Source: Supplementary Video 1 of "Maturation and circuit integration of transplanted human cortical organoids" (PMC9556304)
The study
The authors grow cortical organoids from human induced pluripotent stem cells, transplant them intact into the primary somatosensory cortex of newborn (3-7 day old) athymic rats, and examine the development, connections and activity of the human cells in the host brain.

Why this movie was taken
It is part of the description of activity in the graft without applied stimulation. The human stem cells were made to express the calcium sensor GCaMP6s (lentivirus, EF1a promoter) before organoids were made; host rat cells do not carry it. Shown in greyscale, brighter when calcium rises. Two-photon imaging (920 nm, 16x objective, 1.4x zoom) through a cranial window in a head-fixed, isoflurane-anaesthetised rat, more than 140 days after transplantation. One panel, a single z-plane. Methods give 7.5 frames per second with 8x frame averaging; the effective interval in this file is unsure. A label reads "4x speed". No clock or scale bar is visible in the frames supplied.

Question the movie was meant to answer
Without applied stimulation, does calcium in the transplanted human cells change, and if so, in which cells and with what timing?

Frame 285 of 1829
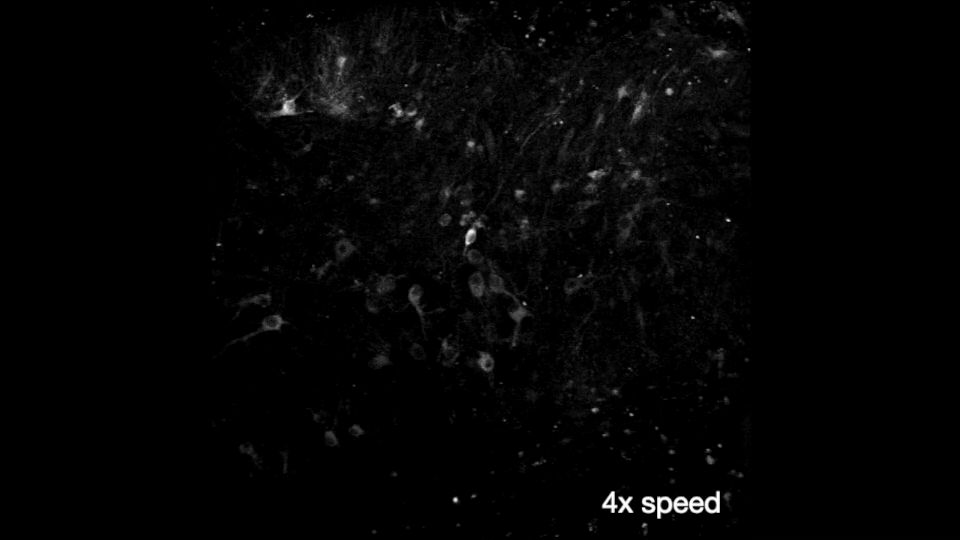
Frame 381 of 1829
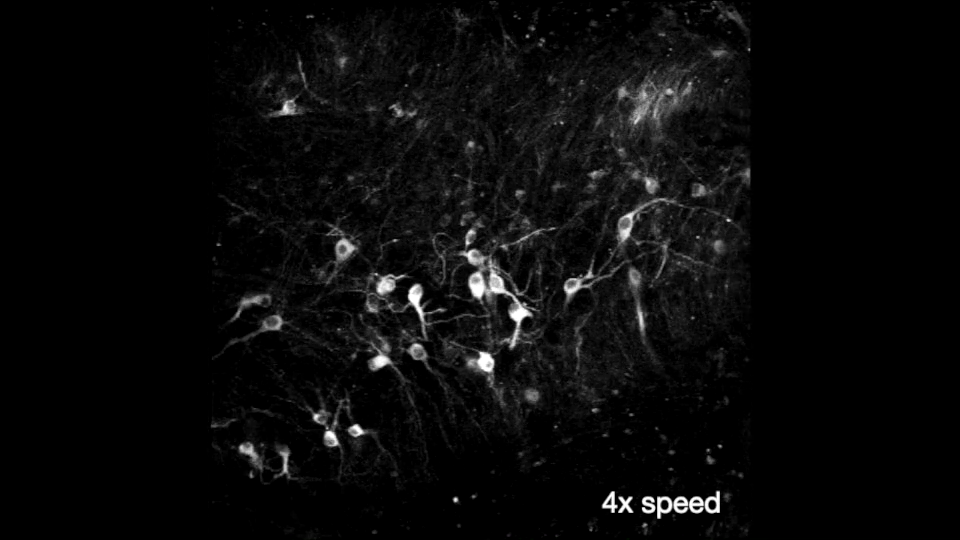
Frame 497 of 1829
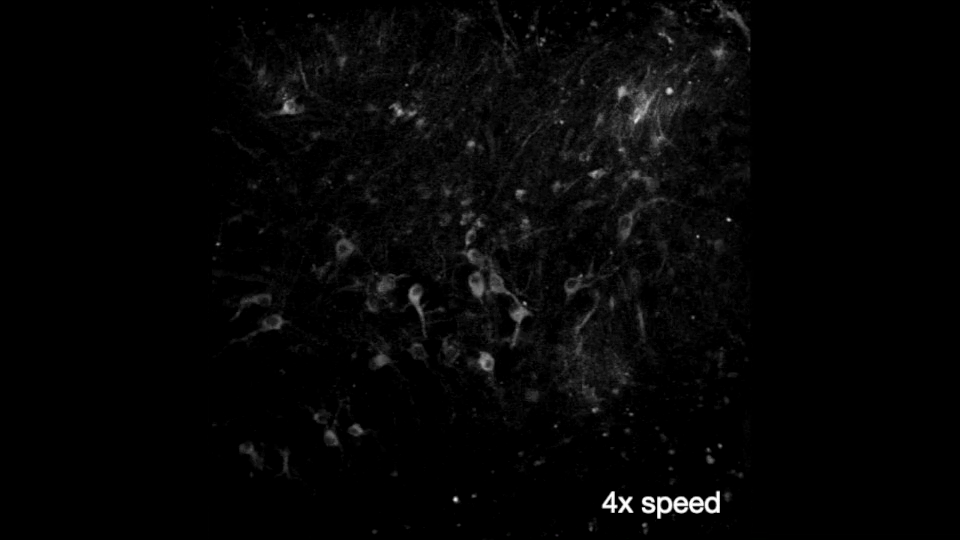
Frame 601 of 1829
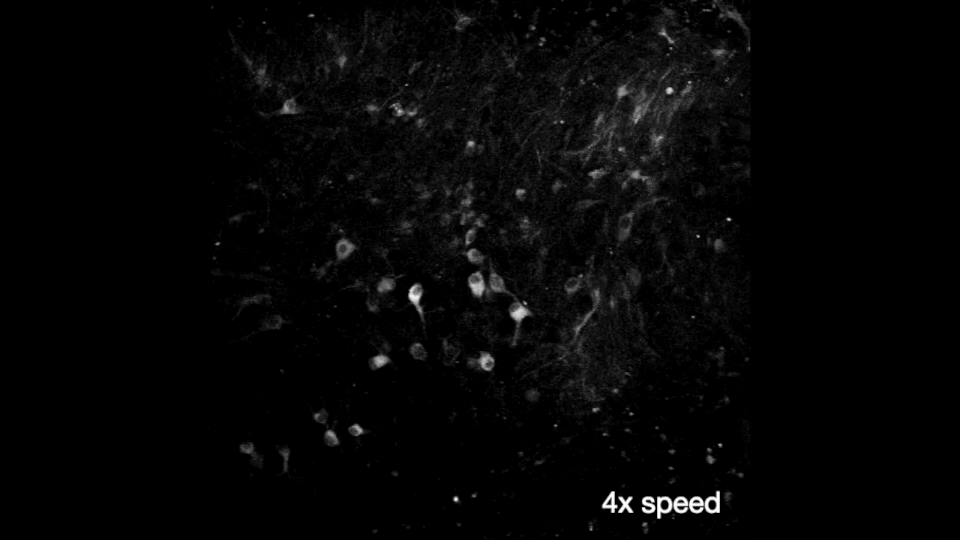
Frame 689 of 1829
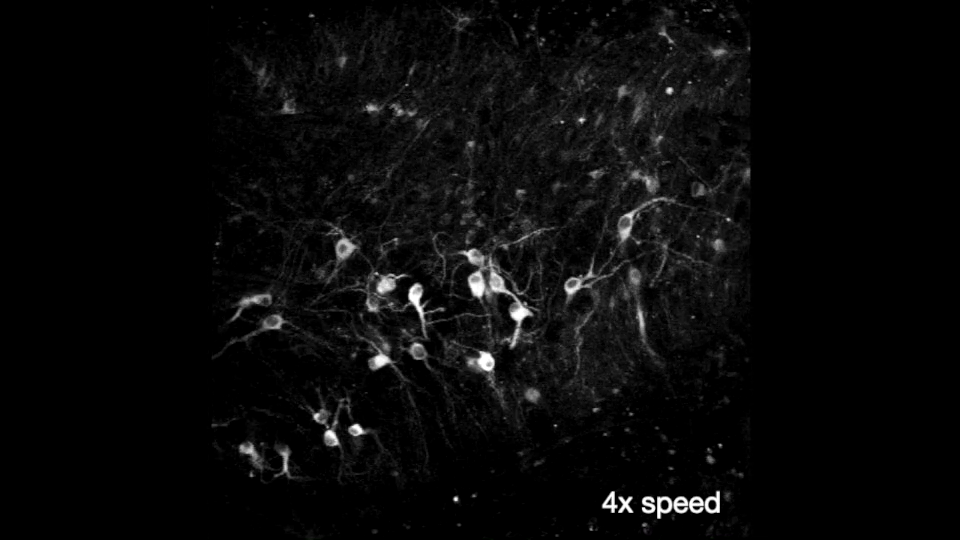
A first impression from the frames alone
Slow activity passes leftward through neighbouring bushy territories, in two separate episodes. Seen: at 205-230 a bushy patch glows above the small bright cluster; by 280-285 the patch to its left and the cell on the dark slit farther left are lit, and the slit cell stays lit to about 430. In the second episode a halo around the same cluster is lit from about 1001 to 1177, the elongated spot to its left dominates at 1229-1285, and the adjoining fan farther left dominates at 1329-1337. The notes described a hand-over between two cells at 1309-1325, but the longer sequence and its repeated direction were not described. Inference: calcium or a transmitter signal may pass between coupled human astrocytes that tile the tissue, each roughly dome-shaped territory activating in turn. The pace differs between episodes, a faint left patch was already present at 173-189, and two instances could be coincidence.

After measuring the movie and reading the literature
Slow glowing patches in graft, no proven wave
In a human brain-tissue graft in one rat, bushy patches that look like human support cells light up slowly and independently of the neurons' shared flashes, but a wave passing leftward from patch to patch is not established.

The claim of a leftward wave does not hold up; the slow patches themselves are real.

An automatic list of local rises gave no leftward excess in the same strip (62 events; 16 leftward and 18 rightward pairs at short lag, p=0.68) or in a held-out part of the graft (132 events; 63 and 70, p=0.75), and no clustering in time between neighbours. That list includes small neurite events, so it could miss a rare wave of whole patches. Fourteen hand-picked events did favour leftward steps (4-0 and 5-0, p about 0.015; 6-2, p 0.07-0.10), but the region and direction were chosen after viewing, and they too were not clustered (p 0.19-0.58).

What is seen is a band of bushy patches above the neurons that flash together. Fourteen slow rises took 1.6-5.9 s, raised brightness 1.5-14-fold and lasted seconds to more than a minute. They were not tied to neuronal bursts (29% near one, 31% expected). The patches are 35-65 um wide, barely overlap, and 7 of 9 mapped events spread outward from their own centre. This fits astroglia, which the paper documents as human cells in these grafts (Fig. 1). No marker was imaged, so identity is inferred.

The first episode is not orderly: the far-left patch rises first (145), then the right patch (201), then the middle patch and slit cell together (261), then far-left again (277, 417). The second runs right to left (985, 1073, 1101 and 1285, 1305), with gaps of about 12, 4 and 27 s, an out-of-order event at 1205, and a background that brightens from 950 and stays up. The one tight step, spot to fan at 1285-1305, followed 1 of 3 spot rises. A true hand-over there is possible but untested, as are coupling and mechanism. Chance order is the favoured explanation; a shared vascular or neuromodulatory drive remains open.

The paper describes synchronous, rhythmic activity. Its Fig. 4i nevertheless carries three slow, unlabelled bottom rows; by timing the lowest is the slit cell and the next the upper-right patch. So slow activity is partly plotted, uncommented.

The nearest opened paper, PMC387267, reports slow astrocyte events in anaesthetized rats, with occasional propagation by eye. Human graft astrocytes were also imaged in vivo in PMC12250119. What is left is a human-organoid instance, in one field of one rat; the only other movie is behavioural. Marked astrocytes and gap-junction or purinergic block in several grafts would decide it.

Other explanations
1) Independent events that look ordered by chance: favoured, ~55% for the sequence. For: automatic list shows no direction or clustering, clustering p 0.19-0.58 by hand, 1 of 3 spot rises followed by the fan, far-left out of order, centre-outward filling. Against: close timing of the abutting 1285/1305 pair; the hand-list direction p ~0.015.
2) Common drive (vessel, neuromodulator, anaesthesia) with unequal delays, ~20%. For: slit cell and middle patch rise together; vessel-like slit; lasting brightening from ~950. Against: onsets spread over tens of seconds. Untested.
3) One large cell filling in stages (spot/fan pair), ~8%. Against: footprints overlap only 2-12%, spot fires without fan at 1593, fan fills from its own centre.
4) Neuronal neuropil or dendrites, ~10%. For: dense radial fibres, no marker. Against: slow, not burst-locked.
5) Focus drift or display artefact, ~5% for the transients, likelier for the long plateau. For: landmark correlation drops to 0.67 in the upper right; baseline rise. Against: local events rise in seconds and mostly reverse.

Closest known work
NEAREST, PMC387267 (opened): two-photon calcium in cortical astrocytes of anaesthetized rats; slow spontaneous events, correlations broad at 10-100 s, propagation sometimes seen by eye; says unprovoked activity does not spread as an intercellular wave. Same: slow events, anaesthetized rat cortex. Differs: rat cells, dye. Left as new: the same kind of event in probable human astroglia of an organoid graft, with whole arbors visible.
PMC12250119 (opened): human iPSC astrocytes with GCaMP6f in mouse cortex in vivo; propagation along one cell's processes. Differs: awake mouse, no hand-over between territories; takes away 'first human graft astrocyte calcium in vivo'.
PMC5519671 (opened): anaesthetized rat astrocytes synchronous with neurons, reduced by gap-junction block. Differs: no lag, burst-linked.
PMC2424136 (opened): rat astrocyte surges weakly related to EEG state, as here.
PMC5640625 (title/abstract only): astrocyte waves by gap junction and ATP in culture.
PMC9792589 (title/abstract only): two-photon imaging of human organoids in mouse cortex.
None of 10 searches returned sequential territory events in organoid-graft astroglia.

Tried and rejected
The leftward-direction claim: failed in the automatic list and in the held-out region. ROI-level direction test: overlapping ROIs double-counted. First detector masked 80% of the field; only its maps used. Second detector dominated by burst residue. Smooth-front speed (0.52 frame/px): columns show two blocks. My earlier figures were corrected by a check: rises 1.6-5.9 s (not 1-3), 1.5-14-fold (not 3-15), widths 35-65 um (not 55-90), footprints distinct (not overlapping). Video 2: behaviour only.

